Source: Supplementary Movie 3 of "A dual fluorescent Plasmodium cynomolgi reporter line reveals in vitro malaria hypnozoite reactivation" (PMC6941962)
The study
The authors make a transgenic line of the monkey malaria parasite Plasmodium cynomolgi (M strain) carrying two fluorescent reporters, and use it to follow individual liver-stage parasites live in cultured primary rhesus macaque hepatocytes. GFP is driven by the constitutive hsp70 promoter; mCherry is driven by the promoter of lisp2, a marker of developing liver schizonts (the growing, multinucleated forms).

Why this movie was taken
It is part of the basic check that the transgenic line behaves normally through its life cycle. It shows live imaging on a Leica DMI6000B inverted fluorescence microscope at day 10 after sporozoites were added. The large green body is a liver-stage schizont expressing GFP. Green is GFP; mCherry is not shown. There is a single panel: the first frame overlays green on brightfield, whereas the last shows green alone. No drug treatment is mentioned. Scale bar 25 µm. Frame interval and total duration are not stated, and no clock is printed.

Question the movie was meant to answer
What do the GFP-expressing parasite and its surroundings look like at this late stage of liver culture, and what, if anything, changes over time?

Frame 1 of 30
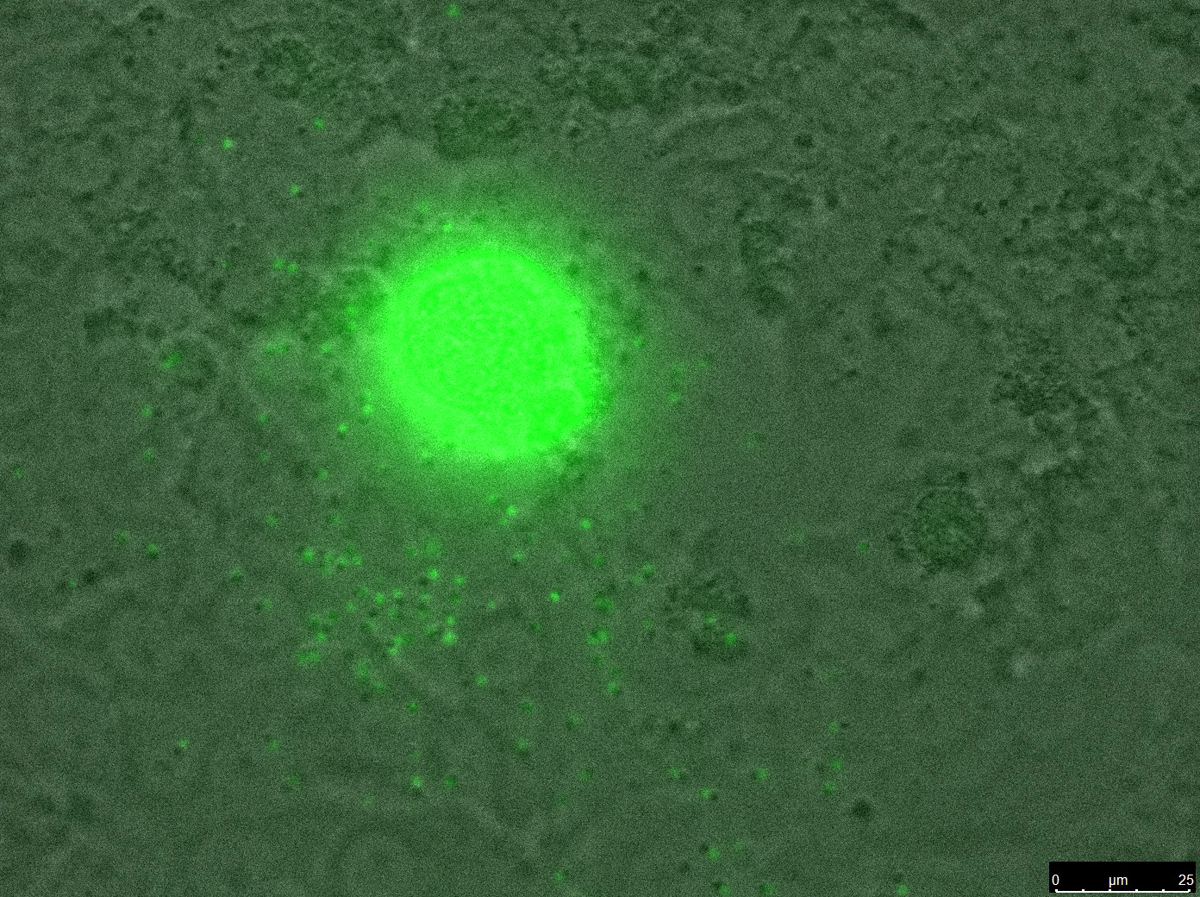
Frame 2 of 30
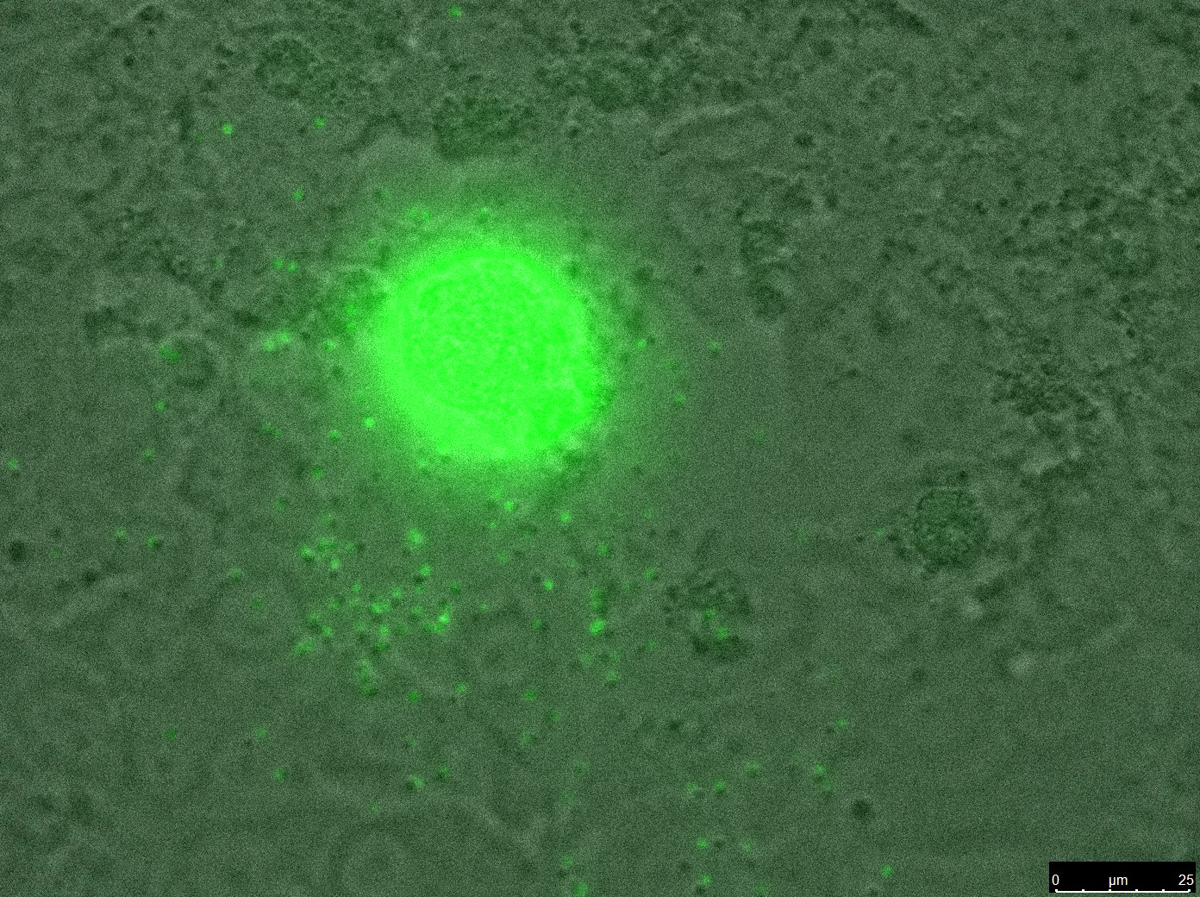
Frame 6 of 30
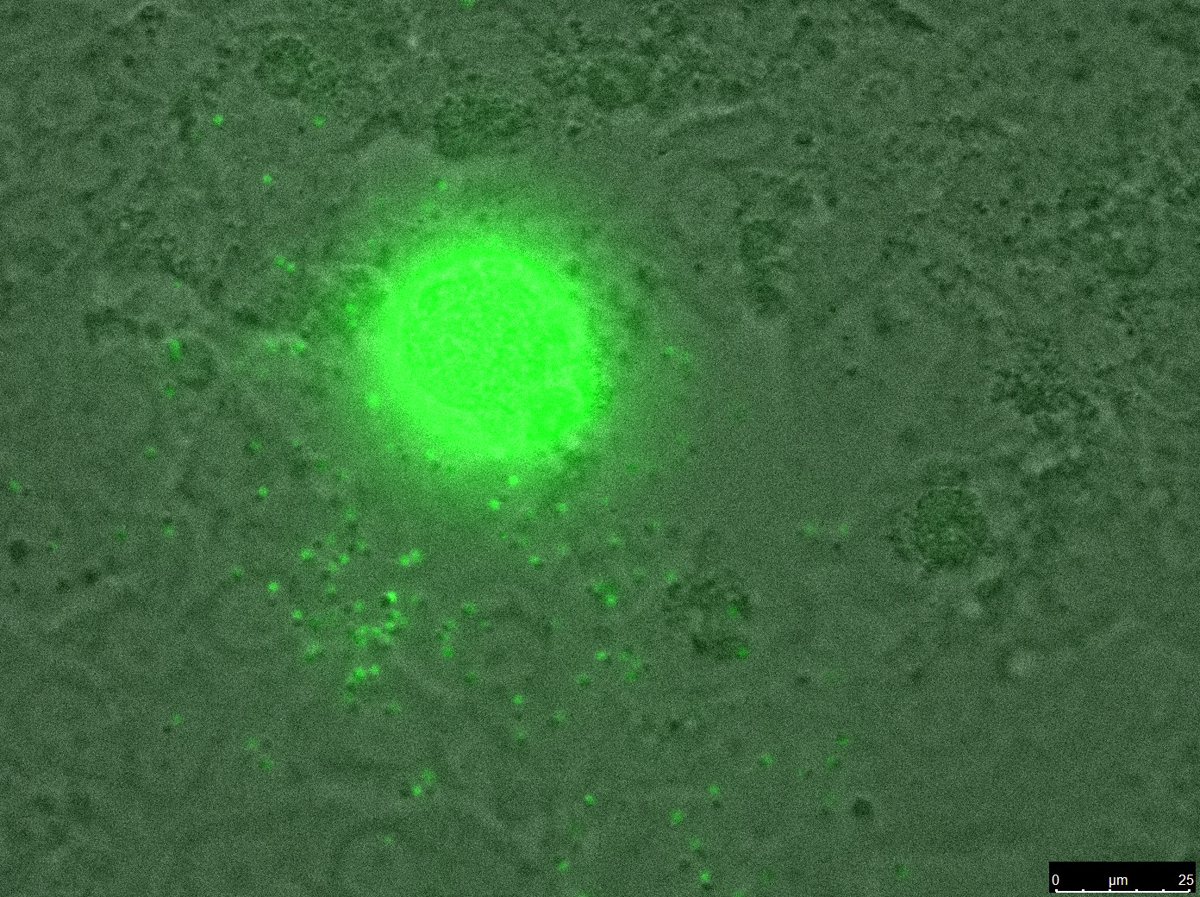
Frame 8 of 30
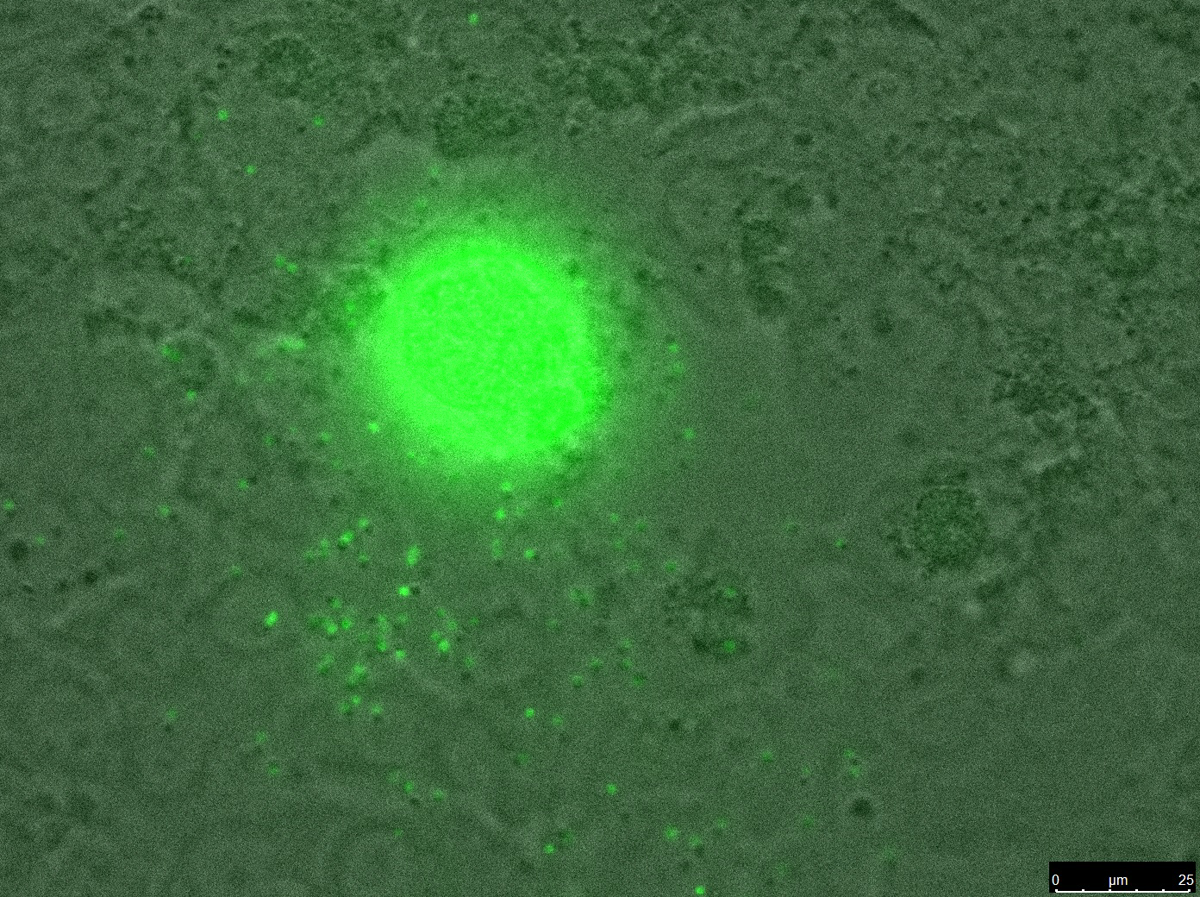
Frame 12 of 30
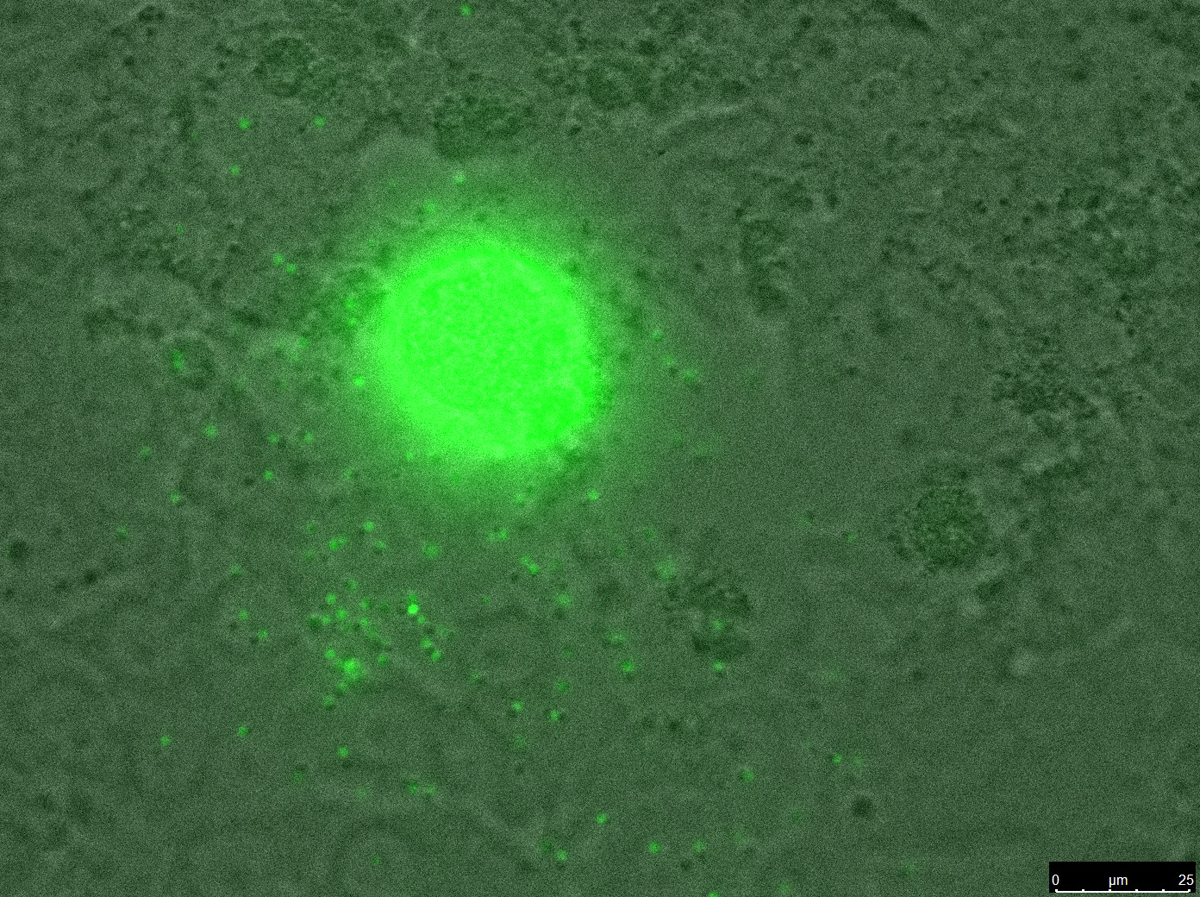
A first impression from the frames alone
The patch looks too compact to be old if its bodies diffuse freely, so release was recent or something retains them. The notes find steps of about 2 µm per frame, with mean squared displacement growing in proportion to elapsed frames. That adds about 2 µm² of variance per axis per frame. A patch roughly 20-25 µm across (standard deviation perhaps 6-10 µm, a rough estimate) would grow from a point in only about 20-50 frames. If the bodies are free, they were shed no more than about one or two movie-lengths before frame 1. If the culture was quiet for longer, something retains them, such as the remains of a host cell, a shallow pocket or weak adhesion. The frames show compactness and mobility; the age is inferred. The movie is too short to exclude confinement on the scale of the patch.

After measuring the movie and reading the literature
Malaria parasite patch: recent, loosely held, or fed
In one movie, about twenty jiggling fluorescent bodies, presumably daughter parasites, form a patch beside a mature liver-stage malaria parasite; it spreads as freely drifting bodies would and not as in a tight closed pocket, but the movie is too short to tell recent release from a wider pocket or slow topping-up.

The deciding tests cannot be run: there is no clock, no earlier image of this site, no membrane marker and no second movie. Everything here concerns one patch in one movie.

A mature schizont lies among about 115 small green bodies, some twenty of them in a patch. The first reader said the patch must be recent or retained. The observation stands: the field is stable to 0.2 px, and bodies gain about 2 µm² of variance per axis per frame inside the patch (52 tracks) and outside it (137 tracks). Patch variance is about 66 µm² per axis, so a burst from a point would need some 20-40 frames. The arithmetic is sound.

The conclusion is weaker. I started simulations from the real positions and compared three ring counts at the end. Bodies at 20-27 µm rose from 5.4 to 12.4. Free diffusion fits (joint p 0.45); closed pockets of 15, 17 or 20 µm radius do not (p 0.015 or less, uncorrected). But a 25 µm pocket fits (p 0.89), and so does free diffusion with one new body every four frames (p 0.79). So a tight pocket the size of the visible patch is disfavoured, while recent release, slow supply and wide or leaky retention remain. Rim bodies that came from elsewhere would weaken even that.

Several measurements lean against simple free spreading. The excess stayed near 19 where 14.5 is expected, inside the range. Core fluorescence fell less than predicted. Median displacement at long lag was low, 18.9 against 31±7 µm². Patch variance growth, 66 to 76, is not significant. Track exits, 1 of 15, have no power.

The age bound also does not cover the other shed bodies. About 28 per frame lie more than 70 µm from the patch; diffusing that far would take around a thousand frames (inference), so release began earlier, came from elsewhere, or involved flow.

The paper already presents this movie as merozoite release, and its Fig. 2 shows a similar compact cluster beside a day-10 schizont; Fig. 3b shows a looser scatter at day 11. One still sets no rate, but a repeat is less expected if patches last only minutes. In P. berghei, merozoites are known to move freely after vacuole rupture. What is seen is mobility and mild spreading; age, source and any barrier are untested. What is left as new is a small measurement on a reported event.

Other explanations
1. Continued supply (from the schizont, above the focal plane, or a leaking host cell) balancing loss, so compactness dates nothing: about 25%. For: slow supply fits (p 0.79); steady core with growing rim; bodies in the window 46 to 51. Against: no emission event seen; the rise may be focus or detection; 0.5 per frame fits less well (p 0.22).
2. Retention in a wide or leaky pocket, such as a host-cell remnant: about 25%. For: a 25 µm wall fits (p 0.89); low median displacement at lag 14; compact cluster in Fig. 2. Against: walls of 15-20 µm, matching the visible patch, fit poorly; no outline I could match to the patch in averaged brightfield, by eye only.
No power: 1 of 15 core tracks passed 16 µm, but the free model expects only about 2 of 19; radial drift did not separate the models.
3. Adhesion: rejected for the mobile bodies; fixed bodies look different (6 tracks).
4. Artefact: drift excluded. Fixed bodies mostly hold brightness. Crowding undercounts the core, so fluorescence was also measured. Rim bodies may have come from outside the patch, which would weaken the case against walls.

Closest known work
Nearest: PMC6941962 (source, opened): same movie, release at day 10, a similar compact cluster in Fig. 2. Left as new: only the measured mobility, the spreading test and the conditional age for one patch.
PMC3164640 (passages opened): P. berghei merozoites spread through the host cell and move rapidly once the vacuole membrane breaks. Same: mobile merozoites limited by membranes. Differs: rodent parasite in HepG2, enclosed detached cells, no dating in the passages read. The authors there call the movement active, which my passive-drift assumption does not cover.
PMC5388802 (passages opened): in P. berghei, merozoites distribute freely in host cytoplasm and merosome separation in vitro needs shear. This supports a host-bounded pool as a rival.
Other searches (titles and abstracts only) found nothing closer.

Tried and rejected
Per-frame Gaussian-plus-background fits: unstable, many late frames at the 16.9 µm bound. Radial intensity fits: SD fell 14.4 to 10.2 µm while the baseline rose, against spreading if taken at face value, but a fit trade-off. Noise-scaled detection accepted compression noise in frames 1-3; replaced by a fixed threshold. Core exits and radial drift: no power. Positive control for time: by 60-120 frames the excess would drop to 10.5 then 6.7 if free, against 20-21 behind a 15 µm wall. My first draft generalised from the 15 µm wall; the wider set of radii narrowed that.

